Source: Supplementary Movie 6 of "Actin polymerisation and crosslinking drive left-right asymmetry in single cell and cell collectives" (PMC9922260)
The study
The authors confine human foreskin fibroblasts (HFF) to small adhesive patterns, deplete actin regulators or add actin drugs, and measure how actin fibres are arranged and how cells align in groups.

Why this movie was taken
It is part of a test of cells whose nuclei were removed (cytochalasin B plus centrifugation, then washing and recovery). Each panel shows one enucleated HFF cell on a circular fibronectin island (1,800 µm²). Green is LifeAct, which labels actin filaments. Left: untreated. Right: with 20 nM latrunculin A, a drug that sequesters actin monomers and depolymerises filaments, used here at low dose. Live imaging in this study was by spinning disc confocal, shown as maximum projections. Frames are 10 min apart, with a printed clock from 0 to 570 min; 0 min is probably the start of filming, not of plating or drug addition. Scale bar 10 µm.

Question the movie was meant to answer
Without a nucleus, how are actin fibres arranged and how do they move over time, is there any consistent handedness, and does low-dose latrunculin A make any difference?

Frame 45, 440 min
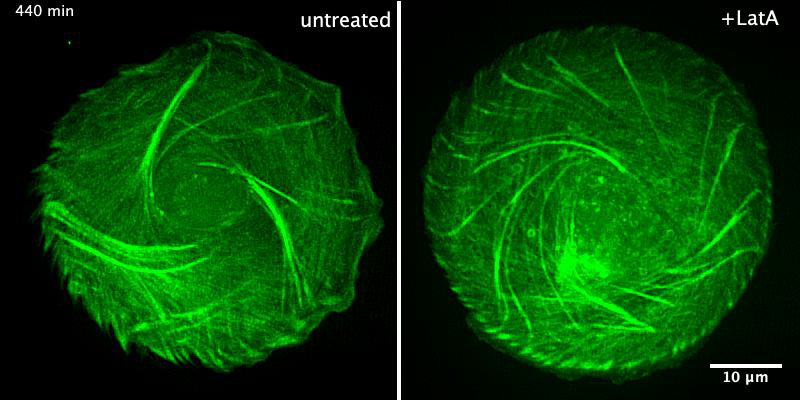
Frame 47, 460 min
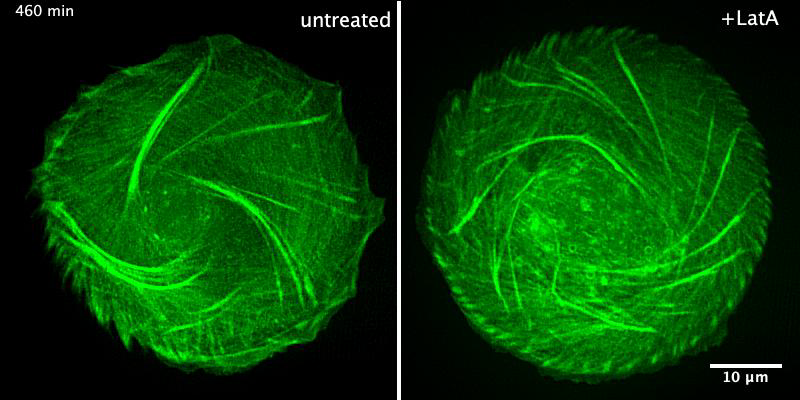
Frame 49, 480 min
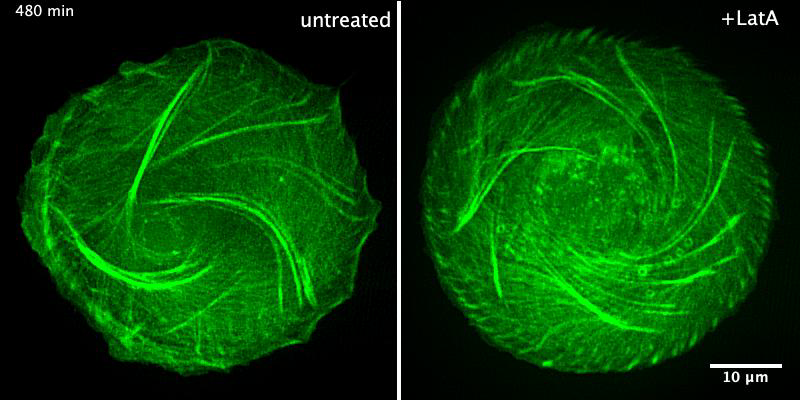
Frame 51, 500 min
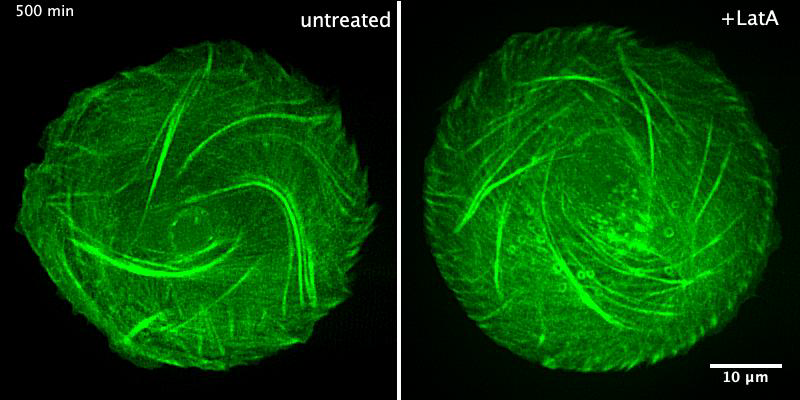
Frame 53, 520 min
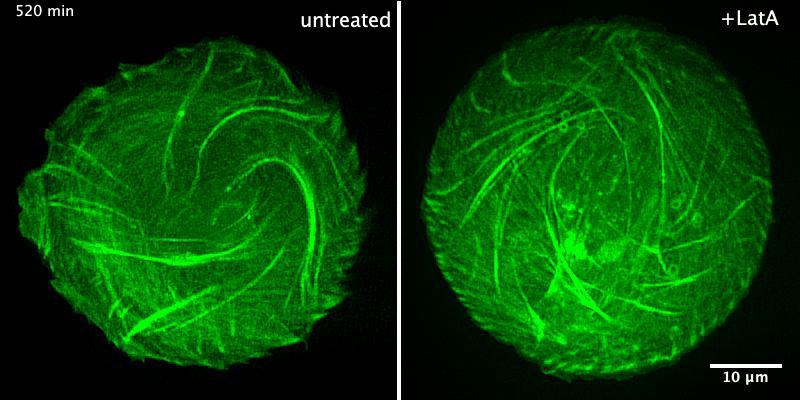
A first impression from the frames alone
Actin collapses into aster-like knots where cables fail, then disperses within about 20 min. Seen: at 430-440 min the arched inner half of a thick cable disappears while a dense spiky actin mass forms at the same place. The mass stretches at 450 min and is diffuse by 460 min. A second spiky knot forms at 510-520 min beside another failing cable and breaks into clumps by 530-540 min. Known: myosin can collapse loosely crosslinked or severed actin into asters in reconstituted networks. Inference: with less free monomer, a broken cable may be compacted by myosin faster than it is repaired. Passive accumulation of the pre-existing puncta is an alternative.

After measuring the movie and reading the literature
Actin knots look like one circling cluster
In one nucleus-free cell treated with low-dose latrunculin, two spiky actin knots that looked like collapsing cables (2 of 2) each arrived moving clockwise, and are more likely one circling actin-rich cluster than cables collapsing on the spot, although the link between the two passes was followed only by eye.

What could not be tested comes first. There is one latrunculin-treated enucleated cell, frames are 10 min apart, and myosin and organelles are unlabelled. Automatic tracking does not join the two knots, because in frames 48-50 it locks onto cables.

The first reader saw actin cables fail and collapse into spiky knots that disperse, and suggested myosin compaction. The bright spiky masses are real, and in frame 45 the mass does lie where the lost arch had been. The order is different. A granular mass is already on the right of the core in frame 42 and moves clockwise in 5 of 5 steps, from +1 to -160 degrees by frame 47. The second knot arrives in frames 51-53 with 2 of 2 clockwise steps, at the same angles 80 min later. By eye, clumps pass the left, top and right in between. Coarse core actin, including cables, rotates clockwise in 44 of 57 intervals, median 33 degrees per 10 min; correlation 0.51 against a shuffle maximum of 0.17. The untreated cell drifts slightly the other way.

In the first event the mass has gained 58% by frame 44, while the arch is still 24.3 um long. The arch is 13.6 um in frame 45. So in 1 of 2 events brightening came before cable loss; the second was not measured.

Several results go against a simple carried cluster. It fades in frames 20-22 and 48, so it may disassemble and reform. The signal nearly doubles between frames 43 and 45. The arch loses more signal (57k) than the mass gains (29k), which allows cable actin to be drawn in. Brightening on the lower flank is not regular: strong near frames 25, 45 and 53, weak at frame 10. Saturation and maximum projection prevent a decision between capture and overlap. I put one carried cluster at 0.65, two locally formed masses at 0.2, and cable collapse at 0.1.

In the five other movies opened, sampled frames show no such knot; one has a similar puncta cluster. The source paper reports the clockwise swirl in enucleated cells and plots only tilt in Supplementary Fig. 8; reviewers were told of unpublished chiral organelle movement. The nearest paper opened, PMC6432717, shows nuclei and keratin following the swirl. What remains new is small: an actin-rich cluster that appears to circle in one cytoplast.

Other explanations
1. Two separate masses, each assembled locally (nucleation or contraction) and then carried clockwise: about 0.2. For: fading in frames 20-22 and 48. Against: clumps seen by eye at left, top and right in 47-50.
2. Broken cable compacted by myosin (first reader): about 0.1. For: in frame 45 the mass lies on the lost arch; arch loses 57k between 44 and 45, more than the mass gains (29k); spiky fan of fibres. Against: mass present in 42-43 and up 58% before the arch is lost; no myosin label.
3. Cluster captures cable ends (counted within the best explanation, 0.25). For: fibres fanning between mass and cable, brightening. Against: saturation and maximum projection prevent a mass balance.
4. Display, splicing or exposure artefact: about 0.05. Against: steady panel mean, frame differences 17.5-18.0 in 43-47.
Focus or projection overlap is not separable from plain overlap and could supply the extra brightness.

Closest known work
Nearest opened: PMC6432717. Same: 1,800 um2 islands, HFF; nucleus and keratin follow the swirl, clockwise in LatA keratinocytes; enucleated fibroblasts still swirl. Differs: in passages read, no circling actin cluster and no LatA enucleated fibroblast; its asters are in EGF-treated NBT-II cells. Left as new: only an actin-rich core cluster that appears to circle in one LatA cytoplast.
PMC10942803 (opened): LatA reverses left-right organelle position in fixed C2C12 cells; no orbit.
PMC6171965 (not opened, search text only): modelled myosin asters that form and disassemble.
PMC5316839 (not opened, search text only): asters in living HeLa cells, driven mainly by Arp2/3 and not myosin.
PMC9922260: source paper, passages opened.

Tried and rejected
First blob-filter script failed with an argument error before tracking. Brightest-mass tracking locks onto cables in many frames, including 41 and 48-50, so it cannot join the two passes. Cable-to-knot mass balance is unreliable: saturation, overlap, and in frames 46-47 the path may follow another fibre. Single-puncta tracking was not attempted at 10 min spacing. Arch length was not measured for the second event. Literature searches gave no direct match among returned titles and openings; this is a limited search.

